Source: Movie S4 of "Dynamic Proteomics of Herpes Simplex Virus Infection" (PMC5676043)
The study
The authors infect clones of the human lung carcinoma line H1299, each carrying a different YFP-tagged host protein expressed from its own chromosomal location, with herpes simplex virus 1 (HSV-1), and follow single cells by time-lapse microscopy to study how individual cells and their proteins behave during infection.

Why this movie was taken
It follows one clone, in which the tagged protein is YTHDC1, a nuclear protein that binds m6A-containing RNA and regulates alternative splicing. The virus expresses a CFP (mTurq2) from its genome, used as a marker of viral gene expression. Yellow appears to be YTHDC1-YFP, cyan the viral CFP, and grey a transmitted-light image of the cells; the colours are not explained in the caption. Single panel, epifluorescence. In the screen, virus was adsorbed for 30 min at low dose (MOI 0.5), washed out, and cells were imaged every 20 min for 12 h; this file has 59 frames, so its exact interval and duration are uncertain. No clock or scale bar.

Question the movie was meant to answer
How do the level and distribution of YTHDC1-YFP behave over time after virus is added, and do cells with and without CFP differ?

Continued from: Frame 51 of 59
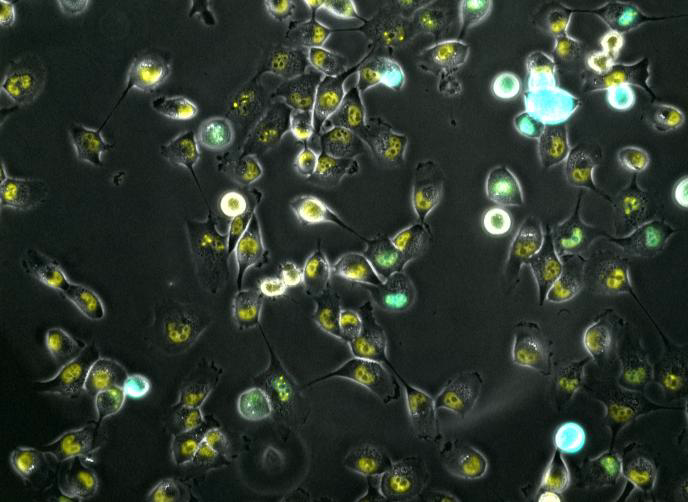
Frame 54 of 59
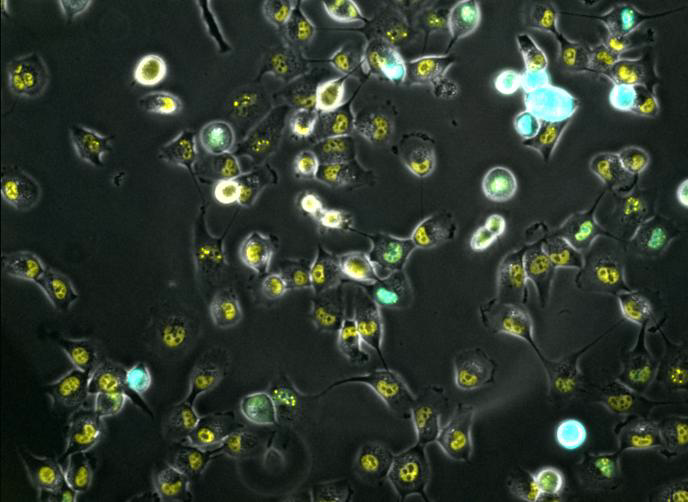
HSV-1-infected cells can still attempt division late in the movie. The lower cell of the right-hand CFP-positive pair, left open before, elongates and constricts into two lobed bodies over about two frames, favouring mitosis over viral rounding, though the bodies have not spread, so a successful outcome is unproven. Its partner meanwhile loses its attachment and rounds up, but CFP and YTHDC1 remain concentrated at its centre. Loss of adhesion can therefore precede nuclear mixing, and it may be cytopathic or early mitotic.

Rounding is also reversible in infected cells. The CFP-positive sphere below the central cluster, round and uncleaved for about ten frames, flattens against its infected neighbour as a single cell, with CFP spread through its body and YTHDC1 not re-formed into foci. It therefore was not dying when it rounded; a mitosis abandoned without division or a passing loss of adhesion would explain this.

Cells without visible CFP keep cycling. A tailed central cell rounds and splits, keeping its tail attached to an infected neighbour. An upper-left cell and one in the upper-centre cluster round up with YTHDC1 dispersed, probably entering mitosis. The left-cluster sphere is still uncleaved, strengthening the case for arrest.

Several right-hand nuclei with little CFP show sharp YTHDC1 foci, but sharper focus may contribute, so I would not count these as new condensation.

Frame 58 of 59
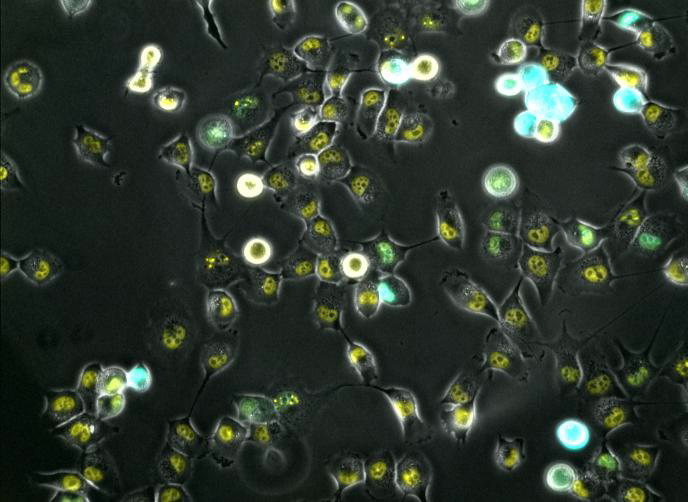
HSV-1-infected cells can still complete mitosis late in the movie: the two lobed CFP-positive bodies at right flatten into attached daughters, with CFP and YTHDC1 concentrated in their nuclei, which settles that division as successful. Their former partner stays spherical and uncleaved for the whole interval, with both signals still central, so cytopathic loss of adhesion is now more likely there.

In the upper-left cell with long-standing YTHDC1 foci and little CFP, CFP now becomes visible around the foci. I called reporter delay less convincing there; in this cell, slow or stalled viral expression now looks a reasonable explanation, with YTHDC1 condensing long before CFP accumulates.

Cells without visible CFP keep cycling. The upper-centre cell splits within a frame, the upper-left sphere is just cleaving, and the tailed cell's daughters spread with nuclear YTHDC1. Three others round up, probably entering mitosis. The left-cluster sphere remains uncleaved, consistent with arrest.

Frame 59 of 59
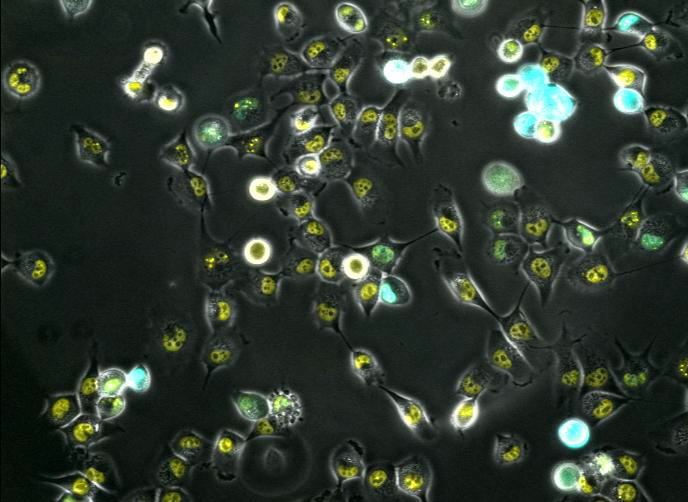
HSV-1 damage now becomes abrupt cell collapse. Within one frame, the late-responding infected cell below the central cluster withdraws its thin, spread body and erupts in surface blebs, and its long-lived YTHDC1 foci merge with CFP into an irregular central mass. A CFP-positive cell in the lower-right group, spread and without clear foci a frame earlier, contracts into a similar granular clump, so collapse does not require lasting foci. Blebbing this fast implies actomyosin contraction against a failing cortex, so apoptosis-like or lytic death is likely, though there is no death marker. At right, the spherical former partner of the dividing infected cell enlarges, loses its sharp bright edge and its central signal evens out; swelling with membrane failure or respreading could explain this.

Cells without visible CFP still divide: the upper-centre sphere beside an infected one splits, and the upper-left pair separates. Three central spheres remain uncleaved.

Overall, YTHDC1 condenses into foci in many infected cells, at variable times relative to CFP, and some later lose the foci as CFP becomes strong, rather than YTHDC1 clearly disappearing. CFP-negative nuclei mostly keep it smooth, except when mitosis disperses it, but a minority carry foci too.

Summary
YTHDC1, a nuclear m6A reader linked to splicing, starts smooth in the nucleoplasm and excluded from nucleoli. Mitosis disperses it through the cell, and it returns as daughter nuclei re-form, probably by import. Viral CFP is just detectable in one nucleus by frame 8 and plain in several by frame 12, roughly 2–4 h into the file if frames are 12–20 min apart. YTHDC1 forms fine bright points in the first CFP-positive nucleus at frames 11–12, and from frame 16 gathers into clear foci in several cells, with CFP between them. One nucleus changes within a single frame (23–24), so existing protein probably moves. Another responds late, with small foci at frames 32–34 and coarse ones by 37. HSV-1 is known to redistribute nuclear speckle components (PMC8531360), so speckle collapse or displacement by replication compartments is plausible, but neither structure is marked. At frames 17–20 an infected cell at upper right appears to fuse with two neighbours, and CFP reaches their nuclei in turn; this three-nucleus body becomes the brightest in the field. Infected cells increasingly round up, though some later divide or respread, and at frame 59 two collapse. Cells without visible CFP keep dividing throughout.

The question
Partly answered. Distribution is the clearer half. Distinct foci were almost absent from CFP-negative nuclei at the start (1 of 265 nucleus observations in frames 1–6), and appear in about 11% of CFP-negative ones in frames 25–42 and about 26% of CFP-positive ones in frames 43–59; strong CFP hides some, so the last figure is a minimum. CFP-negative nuclei mostly stay smooth, but because they are so numerous they hold most of the focal nuclei. In two followed cells foci came first, about eight frames (29–39) and some forty frames (16–56) before CFP, so some CFP-negative cells with foci are probably infected. Conversely, some CFP-positive nuclei stay smooth for many frames (19–31), and one loses its foci (34–37). Level shows no early loss: total nuclear YTHDC1 in flat CFP-positive cells stays within about 20% of CFP-negative ones until about frame 50, then is about a quarter to a third lower, from only about six nuclei per frame. RPAP3 in the companion clone, by contrast, fades from many infected cells by frame 20. Raw separate channels and a mock-infected control would be needed.

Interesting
1. Foci can precede visible CFP (16–56 and 29–39). YTHDC1 could respond to early or stalled infection before the reporter shows. In the companion SLTM clone, nuclear foci also appear in many cells with little CFP, so this may be a shared response of nuclear RNA-binding proteins. Confident of the order, unsure of the cause. Test: stain for ICP4, viral DNA and SC35, with mock infection and polymerase inhibitors.

2. CFP-positive cells can divide (19–25, 37–40, 51–58), and both lower-left daughters carry CFP and foci, while another stays round for about ten frames and respreads undivided (42–54). Work in this cell line describes virus-enforced mitotic arrest, with escape from it detrimental to infection (PMC6570482). Confident of division, unsure why. Test: a cell-cycle reporter with labelled viral genomes.

3. An infected cell probably makes a syncytium (17–20), and cells touching it then gain foci, CFP and round shape in turn (29–47). Fusion is moderately sure, from two borders lost and CFP entering two nuclei one frame apart. Local spread to the neighbours is less sure; shared early infection is possible. Test: a membrane marker and two-colour cell mixing for fusion, and neutralizing antibody for spread.

